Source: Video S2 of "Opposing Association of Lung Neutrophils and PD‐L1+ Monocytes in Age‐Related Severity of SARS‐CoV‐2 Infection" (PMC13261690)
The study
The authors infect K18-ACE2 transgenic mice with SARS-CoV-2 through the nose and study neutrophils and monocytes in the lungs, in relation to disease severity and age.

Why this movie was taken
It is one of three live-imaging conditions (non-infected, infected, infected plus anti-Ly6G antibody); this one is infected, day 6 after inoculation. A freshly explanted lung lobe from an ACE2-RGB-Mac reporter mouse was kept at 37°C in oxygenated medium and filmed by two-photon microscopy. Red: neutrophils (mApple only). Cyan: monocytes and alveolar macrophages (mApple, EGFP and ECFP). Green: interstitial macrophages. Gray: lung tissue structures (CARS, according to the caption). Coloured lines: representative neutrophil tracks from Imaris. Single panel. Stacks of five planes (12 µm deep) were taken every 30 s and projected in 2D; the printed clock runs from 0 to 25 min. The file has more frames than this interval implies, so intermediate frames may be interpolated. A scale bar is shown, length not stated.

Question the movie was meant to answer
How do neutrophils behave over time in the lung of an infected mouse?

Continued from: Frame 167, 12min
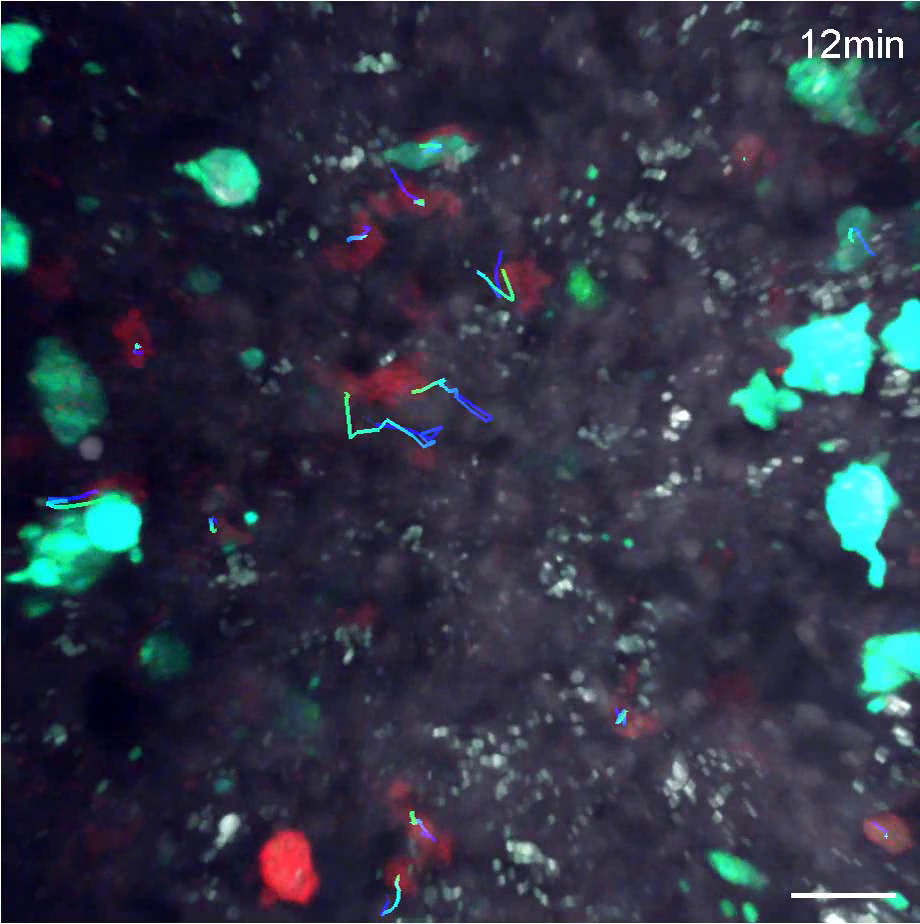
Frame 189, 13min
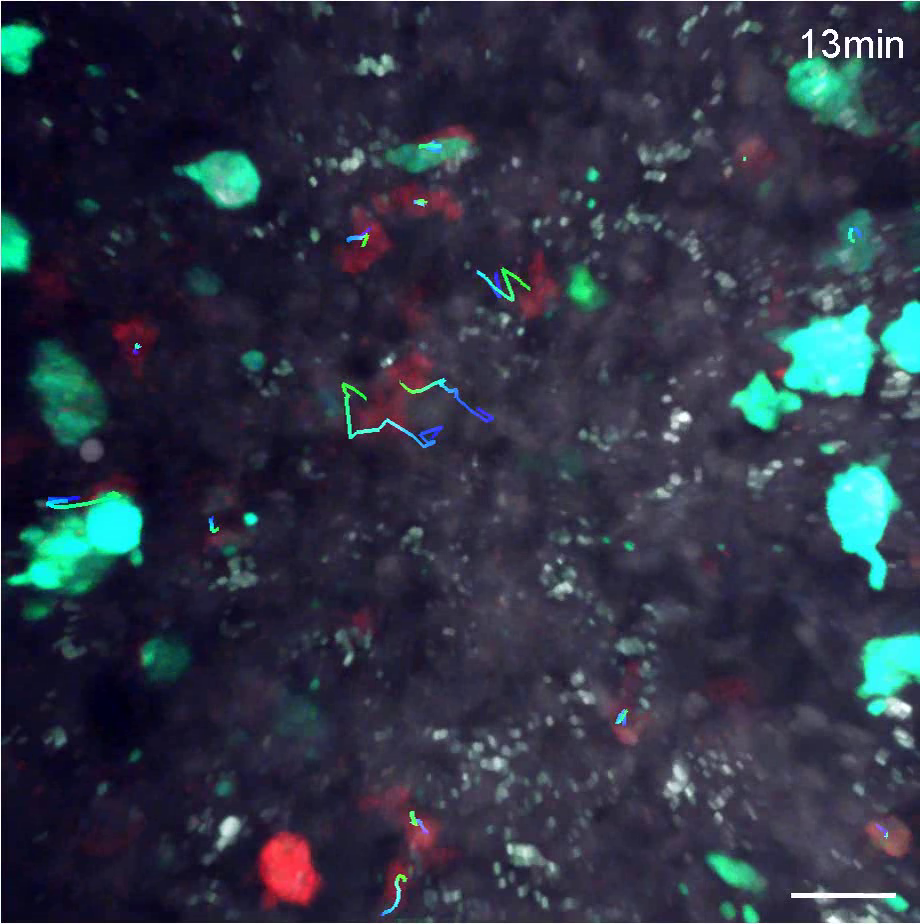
The two middle neutrophils stay in contact but reorganise. Their shared mass swings from lying crosswise to oblique, with one lobe beside the CARS-bright granules and another pushed into the space between their tracks. By 13 min the bridge is thinner and the lower lobe dimmer, so they may be starting to part or one may be sinking out of focus. No other neutrophil joins, which still argues against a swarm.

The former wedge commits to its new front. Its body shifts toward the nearby interstitial macrophage, then stretches upright beside it, leaving a narrow gap. It may be sensing that cell, or a tissue boundary may be deflecting it.

The formerly forked neutrophil draws in its lower process and elongates upward, while the isolated one spreads into a wedge in place. The neutrophil on the rounded macrophage shows less spread but remains there, so this contact persists. The large macrophages and compact neutrophil do not move.

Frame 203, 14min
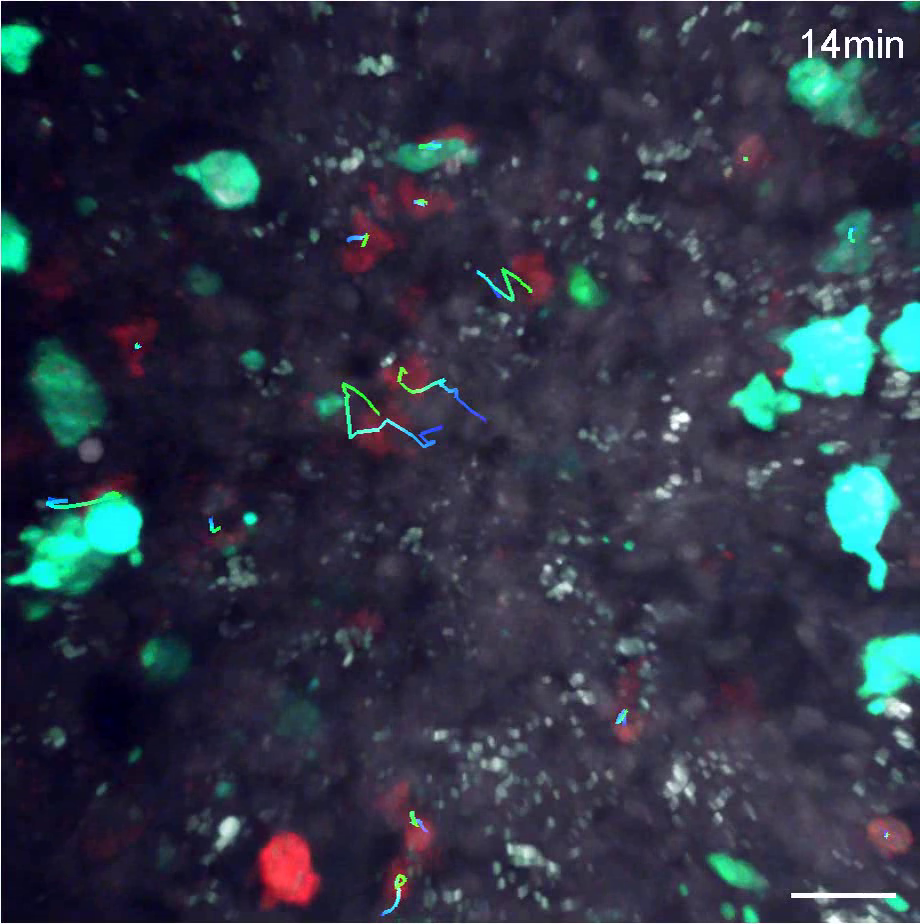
The second meeting of the middle neutrophils also ends in separation. Over the first half minute the bridge between them thins out and the upper lobe gathers into a rounded body beside the CARS-bright granules. The lower body then gathers farther away, back over ground its track had already crossed. Contact lasted only about a minute or two and drew in no third neutrophil, which weakens the mutual attraction I had allowed. A shared narrow route remains the simpler explanation.

A small monocyte-signature cell, barely detectable before, brightens beside the pair. It is probably crawling up into the thin imaged volume, and could be responding to the neutrophils or just passing.

The former wedge loses its upright shape and rounds up beside the interstitial macrophage, still a narrow gap away, so its advance has stalled. The isolated neutrophil extends a lower process in place, and the formerly forked cell pushes out a side lobe. The neutrophil on the rounded macrophage stays.

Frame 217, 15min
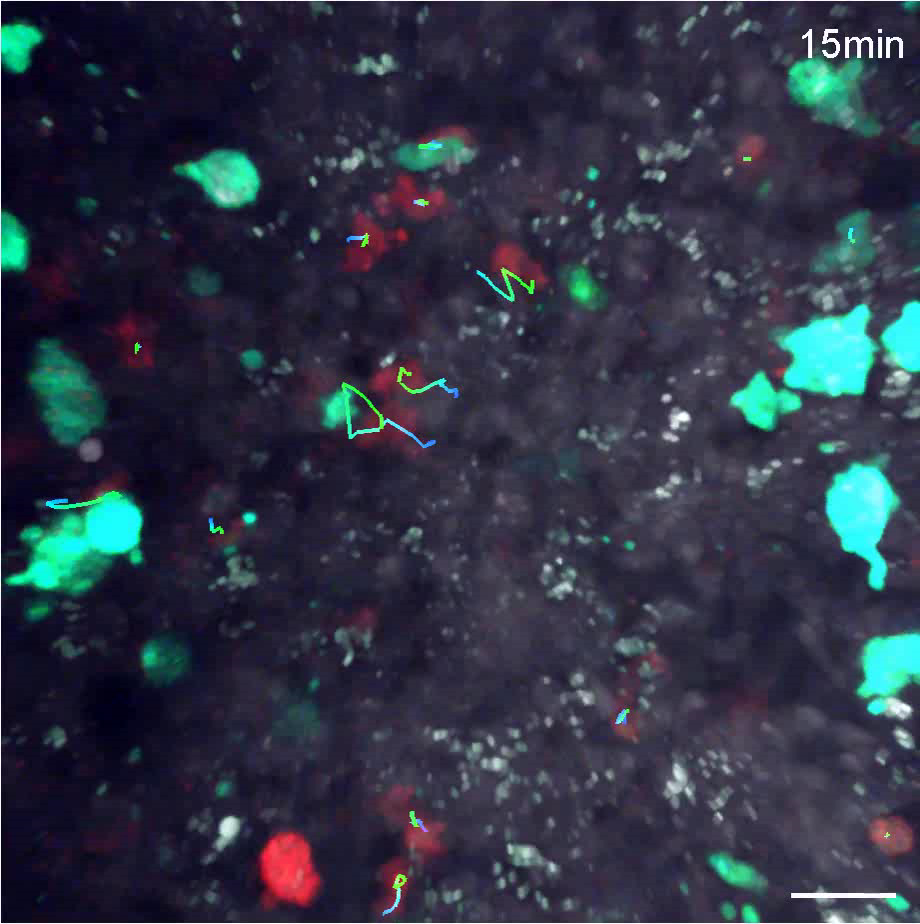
A monocyte-signature cell has now moved in beside the middle neutrophils. It first stretches slightly toward them, then over the next half minute brightens sharply and broadens into an irregular body at the lower neutrophil's old track. That supports a cell crawling up into the imaged depth, though it cannot show whether the neutrophils attracted it. Faint neutrophil signal also appears on its far side, possibly a third cell arriving, so this small mixed group deserves watching, but it is still far short of a swarm.

The lower neutrophil shifts back toward its partner while the upper one spreads downward, nearly closing the gap, so their separation was again brief.

The former wedge pulls its body away from the interstitial macrophage and leaves only a trailing lobe, which weakens the idea of attraction to that cell. The isolated neutrophil withdraws its lower process. In the upper group, a small neutrophil-signature body appears beside the formerly forked cell, perhaps a protrusion tip or a fragment.

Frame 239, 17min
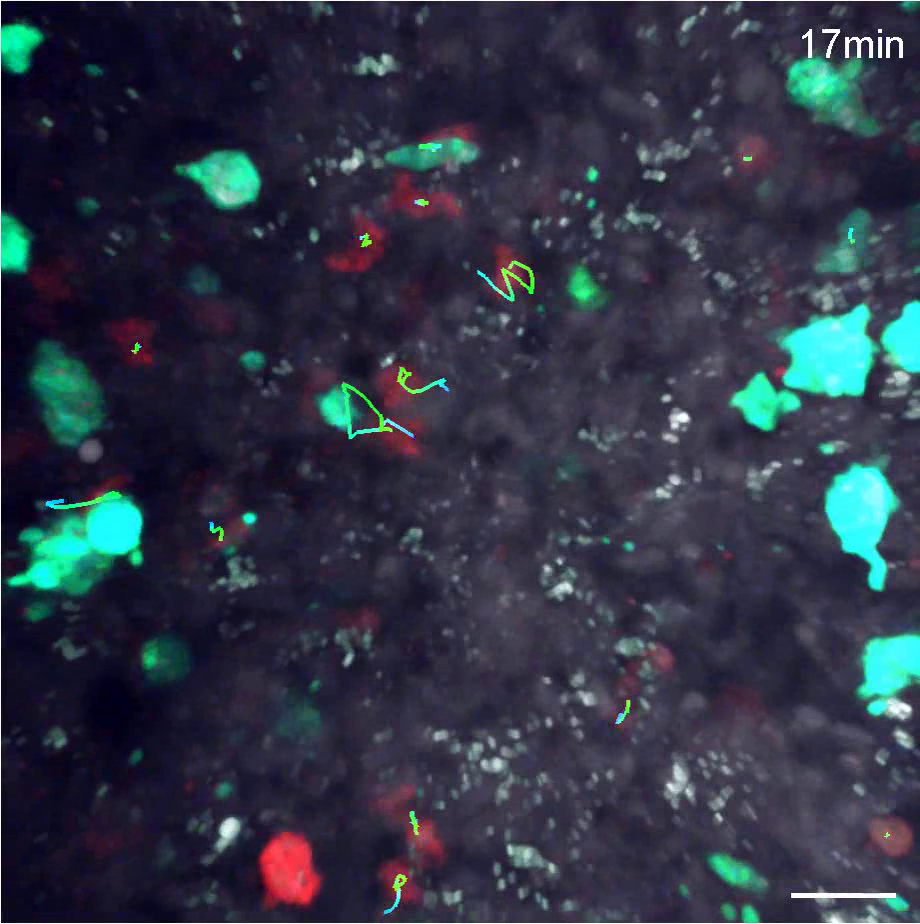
The small mixed group holds but does not grow into a swarm. The monocyte-signature cell stays beside the middle neutrophils, and the faint neutrophil signal on its far side remains dim. The lower neutrophil stretches obliquely outward along its old track within the first half minute, then keeps that shape, while its partner gathers into a broader body. The two still touch or overlap, so contact is not making them converge.

In the lower part of the tissue, a neutrophil that had kept its place now seems to move off. Its signal fades there over about a minute and a half, while a body brightens about a cell length or more away, beside a cluster of CARS-bright granules. The drawn track joins the two, which would make arrest temporary. Dim neutrophil signal already lay between the sites, so one cell sinking out of depth as another rises would look the same.

The formerly forked neutrophil draws into a smooth crescent as the small body beside it disappears, which favours a withdrawn protrusion over a fragment. The former wedge loses its trailing lobe, narrows and loops back over its own path, farther from the interstitial macrophage, consistent with local search. The isolated neutrophil broadens without travelling.

Faint neutrophil signal also emerges between it and the upper group, perhaps a cell entering the imaged depth. The neutrophil on the rounded macrophage thins along its edge but stays.

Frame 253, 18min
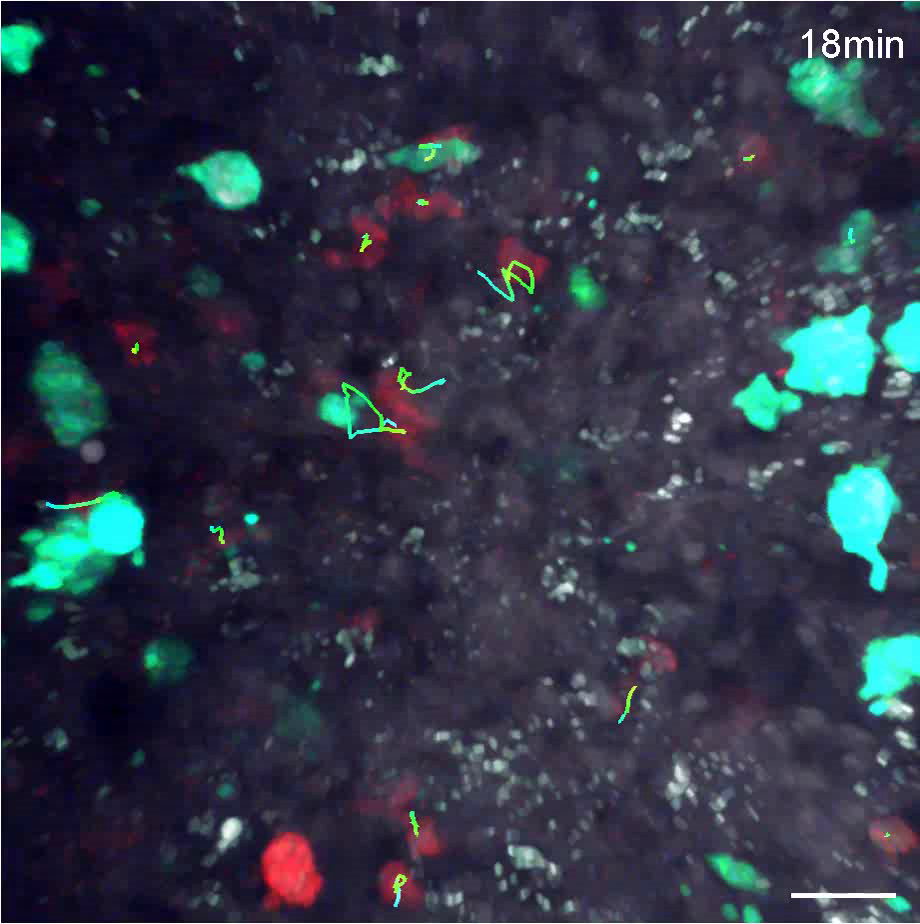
The middle neutrophils draw together for a third time, again without becoming a swarm. Within the first half minute the gap between them fills and they form one oblique body; over the next it broadens and sends a faint extension farther outward. Their repeated joining and parting fits two cells sharing a confined route, although weak mutual attraction remains possible. The monocyte-signature cell stays alongside, and the neutrophil signal beyond it is still faint.

The former wedge stays narrow at first, then abruptly spreads toward the interstitial macrophage it had just moved away from, probably as actin opens a new front. In the upper group, the formerly forked neutrophil's crescent divides into a main body and a small side lobe, while its arched neighbour thins and becomes irregular, both staying in place.

The faint signal between this group and the isolated neutrophil strengthens into a small body, supporting a cell entering the imaged depth. The neutrophil on the rounded macrophage leaves the shoulder where it appeared and gathers on the other one, toward the rest of the cluster, so it is crawling around the rim rather than ending the contact.

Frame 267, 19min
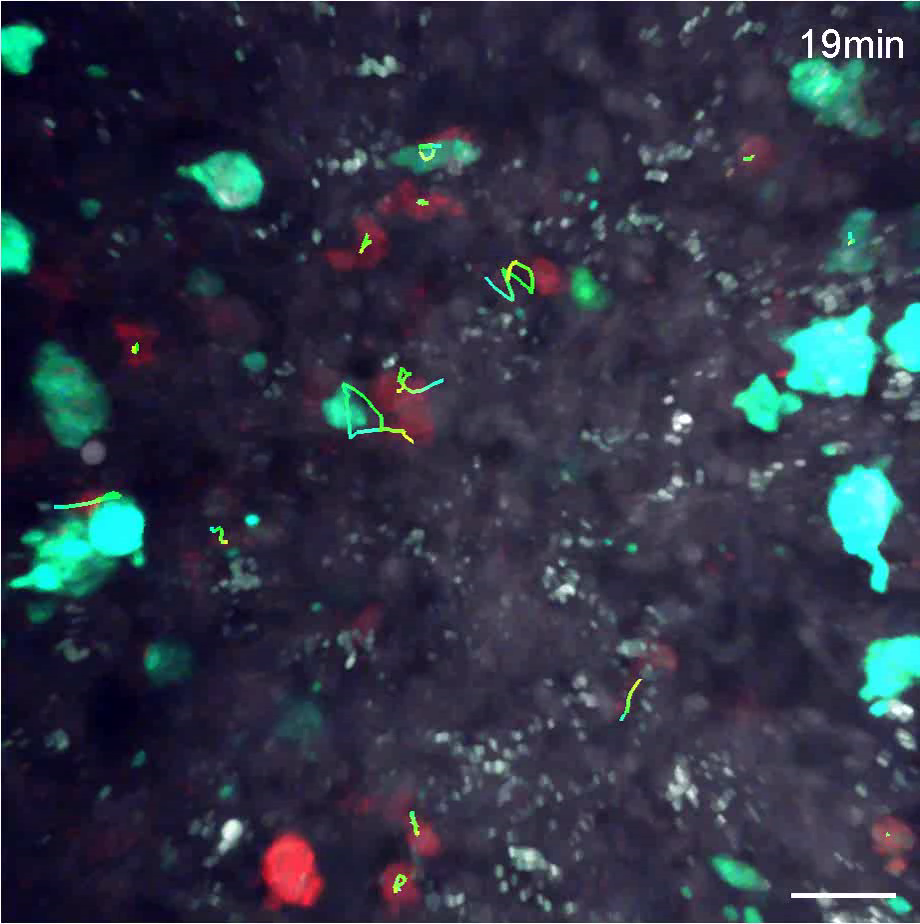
The former wedge follows through on its new front. It shifts toward the interstitial macrophage over the first half minute, then rounds up almost against it, closer than on its first approach. This second visit revives the attraction I had discounted, although repeated passage along the same tissue boundary could also bring it back.

The middle neutrophils remain joined. Their faint outward extension lasts about half a minute, then disappears as the shared mass broadens and becomes more compact, probably a front being withdrawn. The monocyte-signature cell spreads slightly beside them, but no new neutrophil clearly joins.

The neutrophil on the rounded macrophage stays on the shoulder facing the cluster, its signal dipping and then recovering, which probably reflects small movements in depth during a lasting contact. The formerly forked neutrophil reconnects its side lobe into a hooked body, and the isolated one grows angular corners in place. The small body between them becomes dimmer and more diffuse, weakening the idea of a cell steadily entering.

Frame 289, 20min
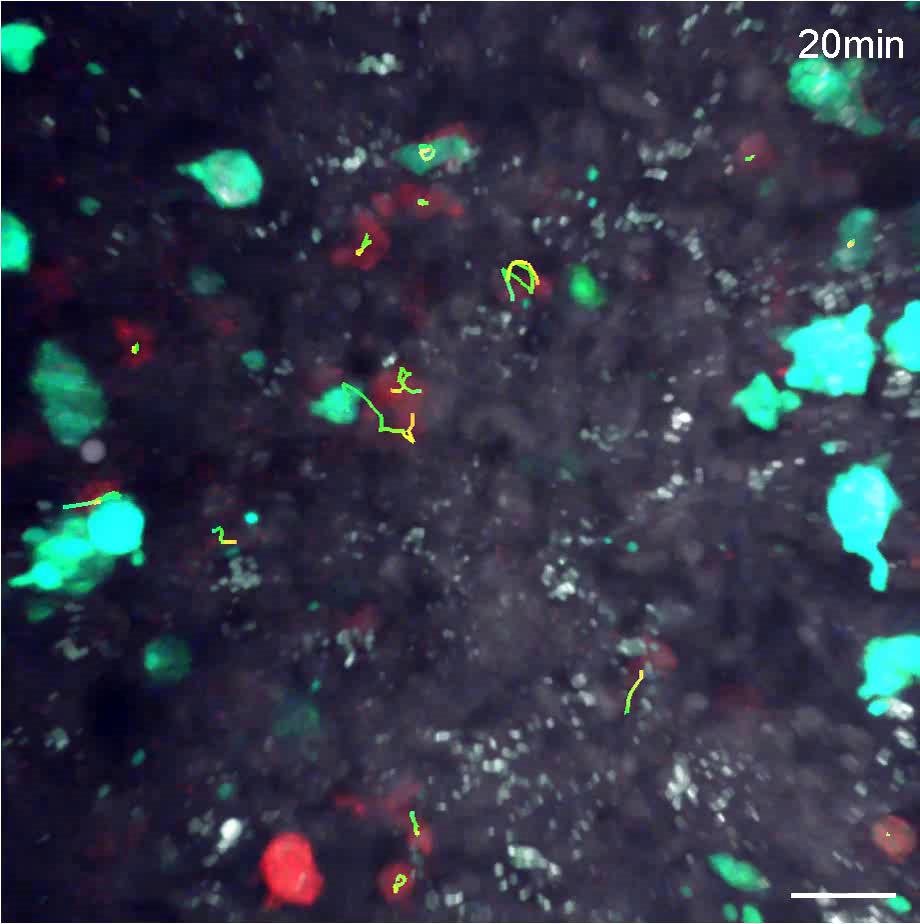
The middle neutrophils end their third joining by contracting rather than parting. Within the first half minute the lower lobe draws in and the shared mass gathers beside the CARS-bright granules, where it stays compact; the lower cell's track turns upward to match. Shared attraction could do this, but so could a narrow route or one cell sliding beneath the other. The monocyte-signature cell first rounds up, then extends a pointed process away from them, so it is not simply homing in on the pair. No new neutrophil joins.

The former wedge retreats from the interstitial macrophage again and dims as its body shifts back along its loop, probably moving partly out of depth. Two approaches without sustained contact favour local search over capture by that cell.

In the upper group, the arched neutrophil reaches toward the formerly forked one, nearly bridging them without either travelling. Above it, neutrophil signal still lines one side of the spindle-shaped monocyte-signature cell, as it has since about 4 min. The neutrophil on the rounded macrophage bulges up from its edge but stays, so both neighbours persist. The isolated neutrophil pushes out an upper lobe in place.

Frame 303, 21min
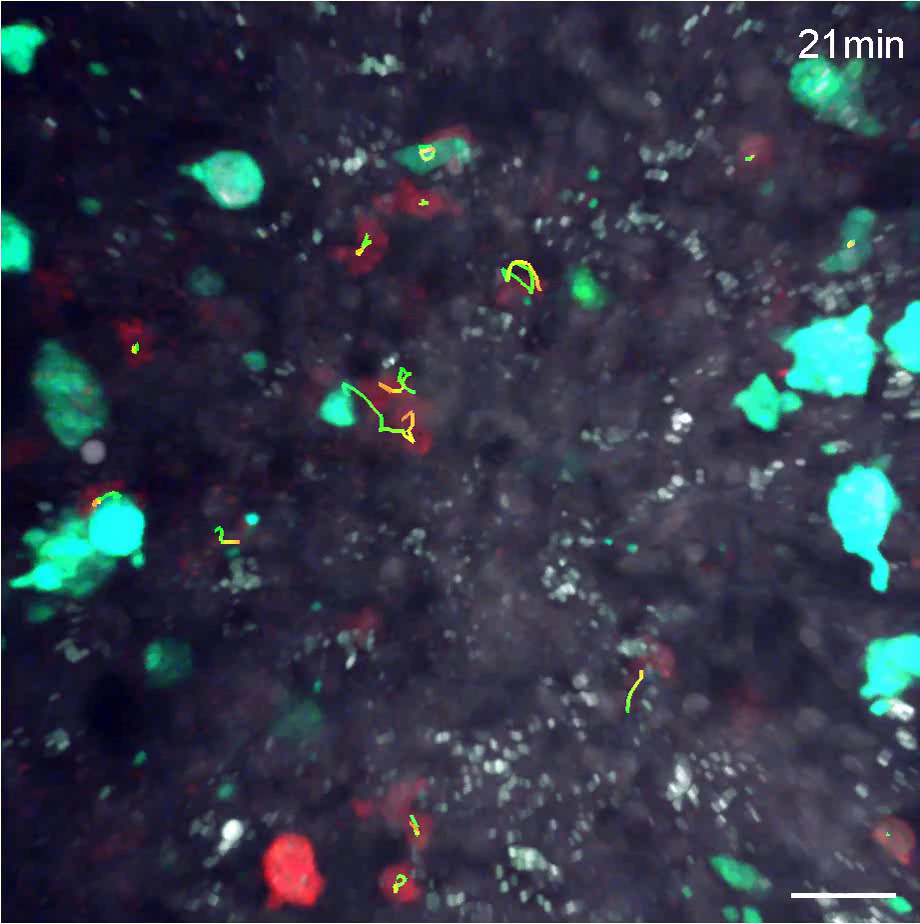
The middle neutrophils reopen after drawing together, so their compact state was another pause. Their shared body first spreads toward the monocyte-signature cell, then about 30 s later pushes a small, denser lobe out on the opposite side, below the pair. Opposing extensions fit two cells repolarising independently, though a single neutrophil spreading along a wall could look similar. The monocyte-signature cell has withdrawn its pointed process and tightened into a smooth, compact body. It stays next to them, but neither side visibly engulfs or clings to the other, and no further neutrophil joins.

In the upper group, the arched neutrophil pulls back its reach and gathers, leaving its neighbour separate, so that near-bridge was a brief protrusion. The former wedge shifts farther from the interstitial macrophage and stays dim, supporting local search over capture. The isolated neutrophil draws in its upper lobe.

The neutrophil on the rounded macrophage flattens around its rim, still in contact. The large macrophages and compact neutrophil are unchanged.

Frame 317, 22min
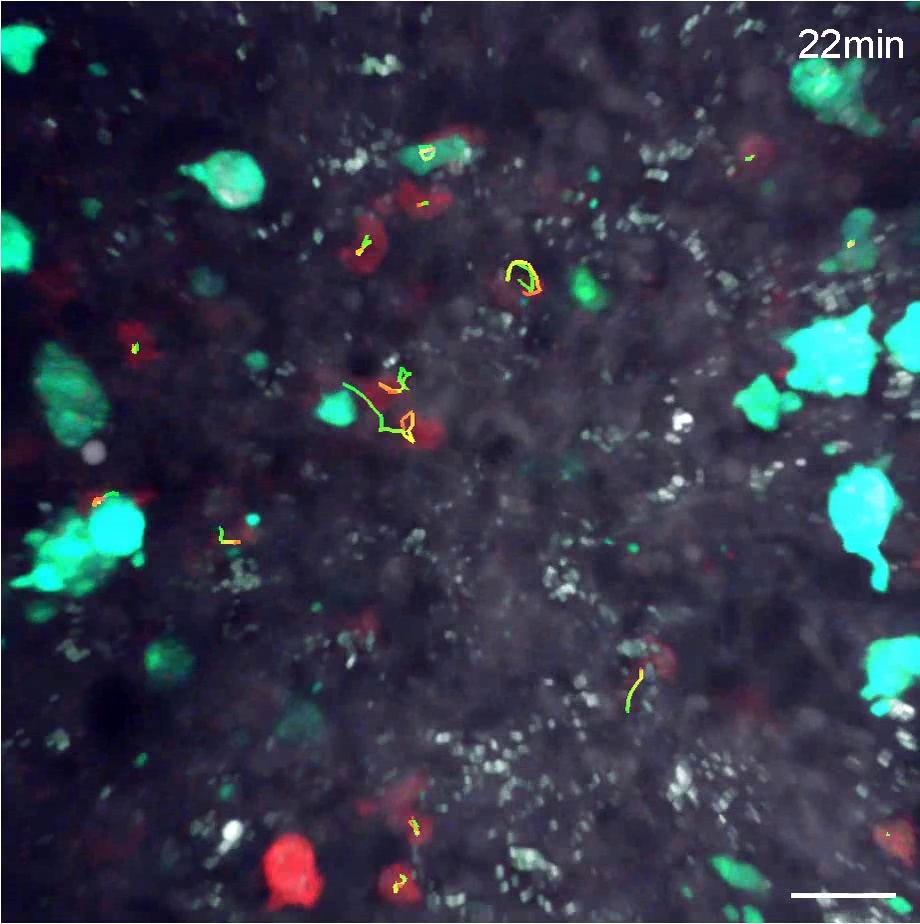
The lower middle neutrophil commits to the side it had only begun to probe. Its small, dense lobe enlarges within the first half minute, then gathers into a rounded body farther from both its partner and the monocyte-signature cell. Dimmer neutrophil signal stays behind at the upper track, so two cells parting explains last minute's opposing extensions better than one cell spreading. This third joining therefore also ends without a swarm. The monocyte-signature cell edges slightly away and becomes more angular, still giving no sign of pursuing the neutrophils.

In the upper group, the formerly forked neutrophil draws in its ragged side and becomes a smooth, upright crescent, while its arched neighbour remodels in place. The former wedge stays dim as its track curls back inside its loop, consistent with local search near the edge of the imaged depth. The neutrophil on the rounded macrophage extends thinly along the rim, so it is still moving while keeping contact. The large macrophages and compact neutrophil stay settled.

